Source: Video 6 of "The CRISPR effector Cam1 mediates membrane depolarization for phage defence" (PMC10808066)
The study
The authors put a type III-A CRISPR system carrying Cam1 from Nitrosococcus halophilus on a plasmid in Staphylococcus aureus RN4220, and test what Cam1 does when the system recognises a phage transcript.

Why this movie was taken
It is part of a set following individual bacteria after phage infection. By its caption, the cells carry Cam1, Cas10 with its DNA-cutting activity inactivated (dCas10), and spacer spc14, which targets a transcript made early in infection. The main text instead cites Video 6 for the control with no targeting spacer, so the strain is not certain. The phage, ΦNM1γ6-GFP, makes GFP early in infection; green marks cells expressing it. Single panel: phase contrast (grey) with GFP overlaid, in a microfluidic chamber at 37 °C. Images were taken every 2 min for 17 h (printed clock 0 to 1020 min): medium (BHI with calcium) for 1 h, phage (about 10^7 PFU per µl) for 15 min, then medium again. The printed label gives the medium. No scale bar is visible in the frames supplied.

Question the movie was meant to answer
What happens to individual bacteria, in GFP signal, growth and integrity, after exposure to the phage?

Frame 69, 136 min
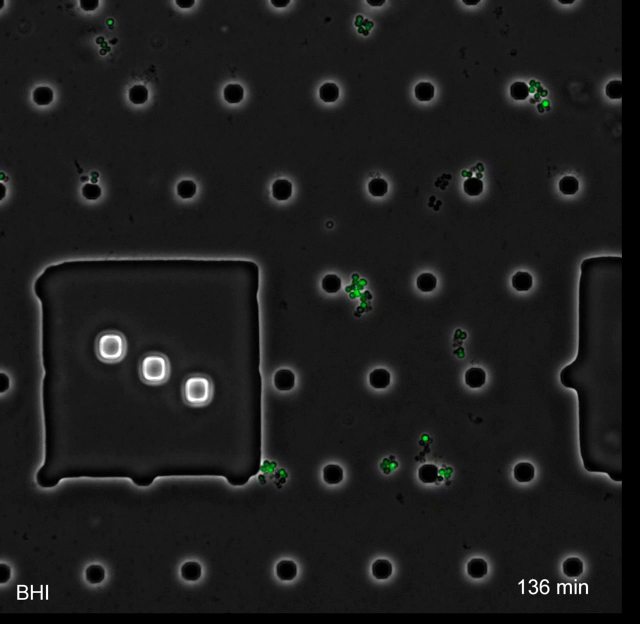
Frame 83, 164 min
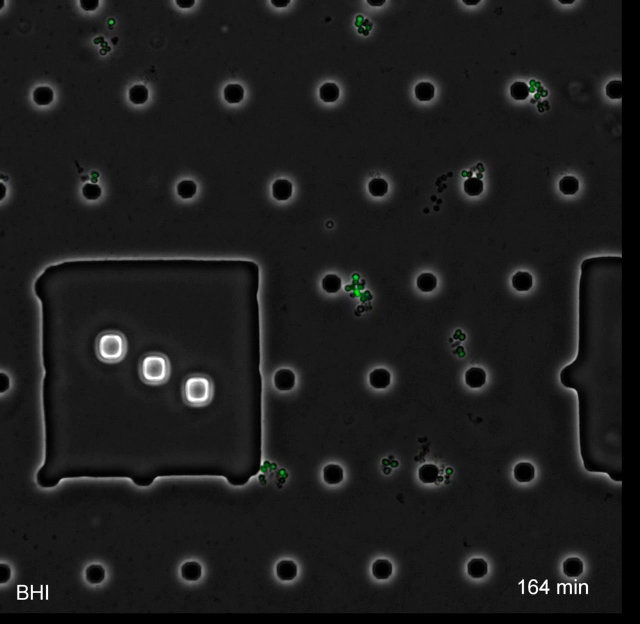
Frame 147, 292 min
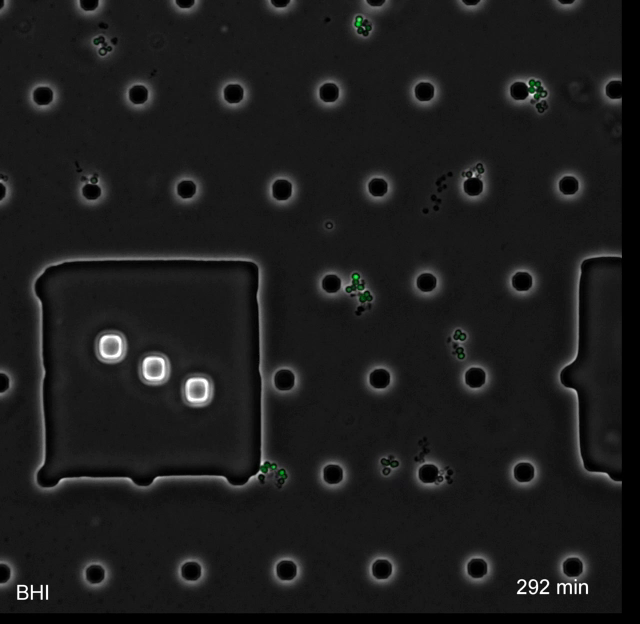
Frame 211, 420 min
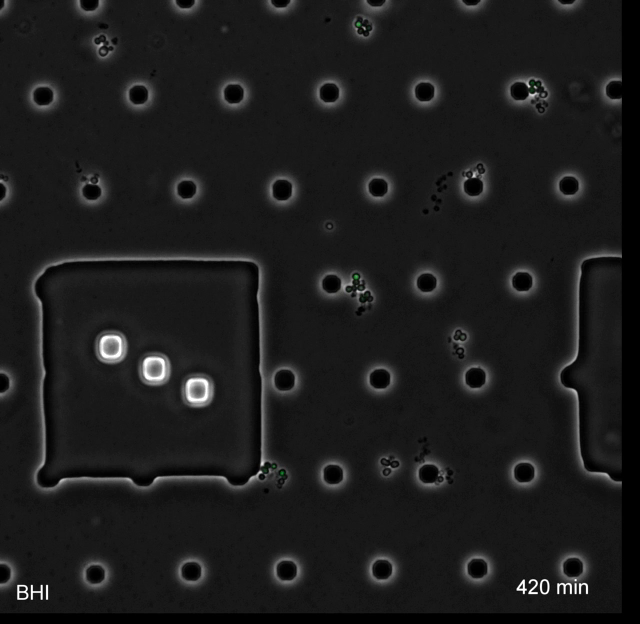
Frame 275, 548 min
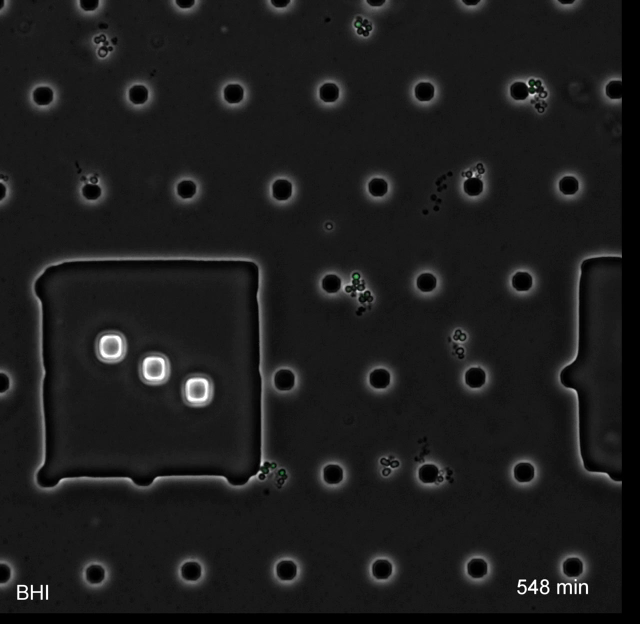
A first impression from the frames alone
Infected cocci become pale inside while some still hold GFP: a possible leaky but unruptured state. Seen: after the lysis wave several cocci keep a full-sized outline with a dark rim and paler centre, and some of these still carry GFP for hours before fading gradually. Established: phase darkness follows cytoplasmic density, and GFP is retained unless there is a breach large enough for protein. Inference: these cells may have lost ions, small molecules or water balance through small lesions while keeping protein. Holin damage without completed wall digestion, metabolic collapse, or Cam1 depolarisation if spc14 is present could each do this. The summary separates the end forms, but not the order of density loss and GFP loss, which would reveal the lesion size. The set's no-spacer movie also has arrested survivors, so Cam1 need not be involved.

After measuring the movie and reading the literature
Some infected bacteria turn pale without bursting
In 5 of 18 tracked phage-infected staphylococci in this movie, the cell centre slowly turned pale while the cell still held the phage-made green protein, but nothing measured shows that these cells were leaking.

What could not be tested comes first: no dye, mutant phage or membrane-potential image exists for this experiment, so leakage and cause are open.

After the lysis wave, a minority of infected cocci stay as whole bodies, and some turn pale inside while green. Pillars and background are constant, so focus and display do not explain it. In 5 of 18 hand-picked survivors the centre brightens by 16-32 units while GFP is flat. This is not the rule: others lose GFP first, are already pale when tracking becomes reliable, or never pale.

The retained GFP is real. Pale cell E_d held it until frame 154 and lost it in two frames. F_b here, and one Video 5 cell after about eleven hours, also lost it abruptly. All three became darker. Paleness therefore is not simply emptiness. Two events warn against a rule: a dark cell became paler when it lost GFP, and one pale cell darkened suddenly after its GFP had gone. I first favoured swelling as the optical reason; radii went up in 3 of 8 cells and down in 2, so I withdraw it. The reason for paling is unknown.

The gradual fade says little about lesions. Cells in separate groups fall together between about frames 150 and 185 (r=0.95, 16 cells; 0.92 without ruptured and brightest cells), and paling does not predict how much GFP remains (n=14, rho 0.01). Three cells fall faster than the rest. A shared cause in imaging or medium is more likely than cell-by-cell leakage. Compression adds steps every 30 frames.

Fig. 5e shows this field in its Cam1 Cas10HD spc14 row, so the strain follows the caption. Video 5, captioned no-spacer, shows pale cells holding GFP in 5 of 9. That suggests Cam1 activation is not required, but the text labels Video 5 differently and the group I compared does not match the figure's no-spacer row, so this stays unproven. Without phage, Cam1-activated cells in Video 2 look mostly dark by eye only.

The paper reports green, non-growing, unlysed cells, and no propidium iodide entry after Cam1 activation without phage. It does not describe pale centres in what I read. Unlysed spheres and ghosts are known from phage lambda, and membrane damage in S. aureus abortive infection. What remains new is a small descriptive point: in some survivors, paling comes before protein loss.

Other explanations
1. Small lesion passing solutes but not protein (first reader; about 20%). For: paling precedes GFP loss in 5 of 18. Against: 3 of 3 pale cells that lost GFP abruptly became darker, so pale does not simply mean emptier; GFP fade is unrelated to paling (rho 0.01, n=14). Test needed, not possible here: graded-size dyes.
2. Activated Cam1 as the cause (about 10%). For: Fig. 5e puts this field in the Cam1 Cas10HD spc14 row. Against: recurs in Video 5, captioned no-spacer. But that identity rests on the caption only: the text assigns Video 5 to dCas10, and my attempt to match a Video 5 group to the Fig. 5e no-spacer row failed (that group keeps a green cell at 400 min; the figure has none). Video 2 darkness is by eye. So Cam1 is not excluded.
3. Focus, drift or display (under 5%): constant pillars and background speak against.
4. GFP bleeding into grey through chroma compression (about 10% as contributor). For: half-resolution chroma, keyframe steps. Against: paling continues to f511 after GFP is gone; seen in Video 5, which lacks the 30-frame steps.
5. For the GFP fade alone: a shared cause (illumination, display threshold, bleaching, medium or pH), about 80%, over leakage; which one cannot be told. Video 5 shows a slower, less uniform fade.

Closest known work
Nearest: PMC10808066 (source, opened): the same cells reported as green, non-growing, not lysed. New here is only the paling and its order against GFP in 5 of 18 cells.
PMC10865782 (opened, passages): lambda-infected E. coli give low-refractility ghosts after lysis, and spanin mutants become unlysed spheres. Same: infection stopping short of rupture. Differs: organism, minutes not hours, no cytoplasmic GFP order.
PMC10127798 (opened, passages): S. aureus Pdp_Sau abortive infection alters membrane potential and permeability (propidium iodide). Same host; no single-cell phase or GFP time course in the passages read.
PMC3224134 (abstract only): lysis-deficient S. aureus phage that kills without lysis.
Four title/abstract searches gave no report of this order; that is weak evidence of absence.

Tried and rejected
Swelling as the cause of paling: measured, inconsistent. First-draft count of 7 of 18: cut to 5, because E_c lost GFP first and T_a was at 39%. First-draft claim that Cam1 is not needed: narrowed, Video 5 strain unconfirmed. Automatic ring counter: finds 26 in uninfected f30 and 319 in Video 4, so unusable. GFP half-times after f180: keyframe steps. Crops missed the cells in checks (partly), 2 (partly), 9; a check ran out of memory midway; a check returned nothing, rerun as 34. Cell choice was by hand from survivors, not a random sample; tracking of crowded cells (M, R_a, R_b, early L_f, F_b) is uncertain.

